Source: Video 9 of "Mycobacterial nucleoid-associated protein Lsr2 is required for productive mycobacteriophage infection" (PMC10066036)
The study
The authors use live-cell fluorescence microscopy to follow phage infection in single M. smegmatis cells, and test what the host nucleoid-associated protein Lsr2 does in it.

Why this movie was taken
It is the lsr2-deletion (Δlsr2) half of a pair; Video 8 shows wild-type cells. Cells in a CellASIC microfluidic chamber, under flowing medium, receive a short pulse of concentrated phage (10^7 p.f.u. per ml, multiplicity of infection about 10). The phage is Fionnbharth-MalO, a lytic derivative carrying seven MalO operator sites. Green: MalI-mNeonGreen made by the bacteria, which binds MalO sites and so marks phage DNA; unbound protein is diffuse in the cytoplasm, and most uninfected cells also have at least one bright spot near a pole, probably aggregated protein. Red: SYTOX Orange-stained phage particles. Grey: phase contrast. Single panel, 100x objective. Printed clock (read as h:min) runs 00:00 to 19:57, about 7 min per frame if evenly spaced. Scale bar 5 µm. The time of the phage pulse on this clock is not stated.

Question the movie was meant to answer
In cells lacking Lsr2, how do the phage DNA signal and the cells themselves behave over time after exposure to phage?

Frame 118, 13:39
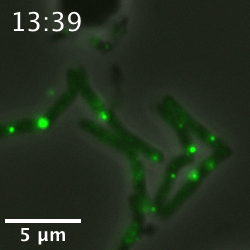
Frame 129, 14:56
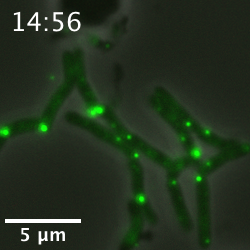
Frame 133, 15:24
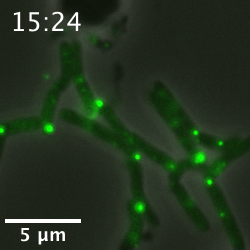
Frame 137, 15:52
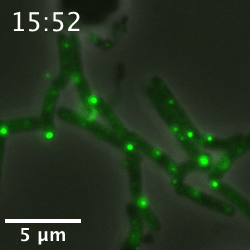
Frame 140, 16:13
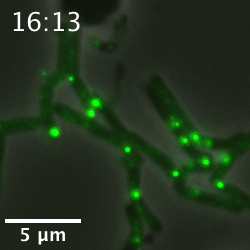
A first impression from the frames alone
Granular infection-like signal starts hours after the last visible lysis and ends in a late wave of deaths. Seen: no cell in view lyses between 08:52 and 17:16, yet granular MalI-mNeonGreen begins at about 13:18 in one cell and about 16:00-16:40 in two other places. Those places then lose cells from 17:16 to 19:50. The second group turned granular before the 17:16 lysis, so that lysis cannot be its source. Granular signal to lysis takes about 2.3-4 h, similar to the first round (foci by 00:49, lysis 03:16-05:08). Inference: the late cells may run a normal-length infection that starts late, so the unexplained part is the delay before onset, not slow execution. Sources could be lysis outside the view, phage held in debris, or inherited stalled genomes.

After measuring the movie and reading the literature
Late second wave of phage infection, probably ordinary
Hours after the first infected bacteria burst, cells at two places among the survivors' descendants brighten with phage-like signal and then burst; wider films from the same study show late infections in both normal and mutant bacteria, so ordinary re-infection is most likely, although no film shows which cell infected which.

What cannot be decided comes first. Antiserum, stained progeny phage or a phage-DNA focus followed through divisions would separate re-infection from inherited genomes. None exists in these files, so the cause below is inferred.

What is seen. In the delta-lsr2 movie the first cells burst between about 03:16 and 05:22, and a neighbour already full of foci bursts at 08:52. I saw no interior lysis from then until about 17:00; detector events at 11:05-12:29 look like a swinging cell tip. Green signal then builds at two places. At the right junction it steps up at about 15:50-16:13. At the inner left it rises slowly from about 13:00, so the stated 13:18 onset is soft. Three cells are clearly lost between about 18:54 and 19:50; two earlier losses are less certain. Against an infection reading, reporter level, stacking and saturation all rise, and spot density never exceeds the first frame.

What it may mean. The right junction fits a normal-length infection that starts late: about 3 h, one site. Movie S3, the same mutant with a phage-encoded red reporter in a wider field, shows seven late onsets, one at the frame edge, and 22 lyses spread over the whole period. All seven follow a lysis in view by 2-3 h, but lysis is so frequent that any moment would. This shows that a phage source exists, not who infected whom. Six of the seven late cells lyse within 4 h; one takes 12 h.

The wild-type movies cut both ways. Four of four late onsets in S2 come 4.2-6.2 h after any lysis in view, and one branch cell in low-dose S7 turns granular before the first visible lysis. So the gap is not confined to cells lacking Lsr2. Equally, these cases have no visible source, and re-infection there needs one out of view.

Ghost-held phage is possible: the inner-left cell touches a ghost, and four of seven S3 onsets lie within 2 um of an old lysis site. The overall ranks, 0.33 in S3 and 0.43 in wild type, are weak. Inherited silent genomes, as in P22, stay open at about 10%.

The paper reports minor outbreaks and strongly reduced later rounds. Figure 4d labels this movie's 19:43 frame 'Outgrowth' without saying that some cells are being lost. What remains new is the timing and that small caveat.

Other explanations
The first is a sub-route of the best explanation; the others share the remaining 25%. 1) Phage held in ghosts and met late: untested. For: the inner-left cell touches the first-round ghost; 4 of 7 S3 onsets lie 1.3-1.9 um from an old lysis site. Against: the other 3 of 7 lie 5.2-7.9 um away, the mean rank against random cell pixels is 0.33 in S3 and 0.43 in WT (0.5 = chance), and 0 of 4 WT onsets were within the nearest 20%; no significance is claimed. 2) Inherited stalled genomes, about 10%. For: surviving lineages were exposed at MOI about 10; gaps without visible source in S9, S2 and S7. Against: no focus followed through divisions; uninfected cells also carry moving foci; the phage is a lytic derivative. 3) Aggregates, stacking and brightening misread as infection, about 10% for the whole event, higher for the left onset. For: rising green and saturation, spot density not above frame 1. Against: 3 cells are clearly lost. 4) Lysis from crowding or light, about 5%. For: no viral marker proves these deaths are phage lysis. Against: most neighbours persist.

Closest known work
Nearest: PMC10066036, the source (passages, figures, legends opened). Same: strain, phage, and a statement that delta-lsr2 has small later outbreaks. Different: no timing of late single-cell onsets. Left as new: only those times in supplementary movies, and the note that Fig. 4d's 'Outgrowth' view includes cells being lost. PMC13484751 (opened; abstract and summary only): D29 in M. smegmatis is 'heterogeneous and asynchronous'; different phage. PMC4697819 (passages opened): P22 carrier cells pass a polar episome to one daughter, seen with a DNA-binding reporter; temperate phage, tracked episome, unlike here. PMC10321612 (passages opened): H-NS silencing keeps phage HQ103 in a carrier state in Y. pestis; here Lsr2 is absent. PMC12991254 and PMC13371907: seen in search only, lysis-time variability.

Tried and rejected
Spot density as an infection measure: not above frame 1. Late SYTOX signal: flat at about 11 from 04:54 on, but progeny are unstained, so this is uninformative. Automatic lysis detection in S9: marks known early lyses but also moving tips and edges (11:05-12:29, 18:05-18:33), so it needs the phase sheets. Debris proximity: suggestive for 4 of 7, weak overall, 0.43 in WT. 'Lysis 1-3 h before each onset' as linkage: rejected, because the windows cover the whole period. Lineage tracking of foci and flow direction: not done; tool calls are used up.

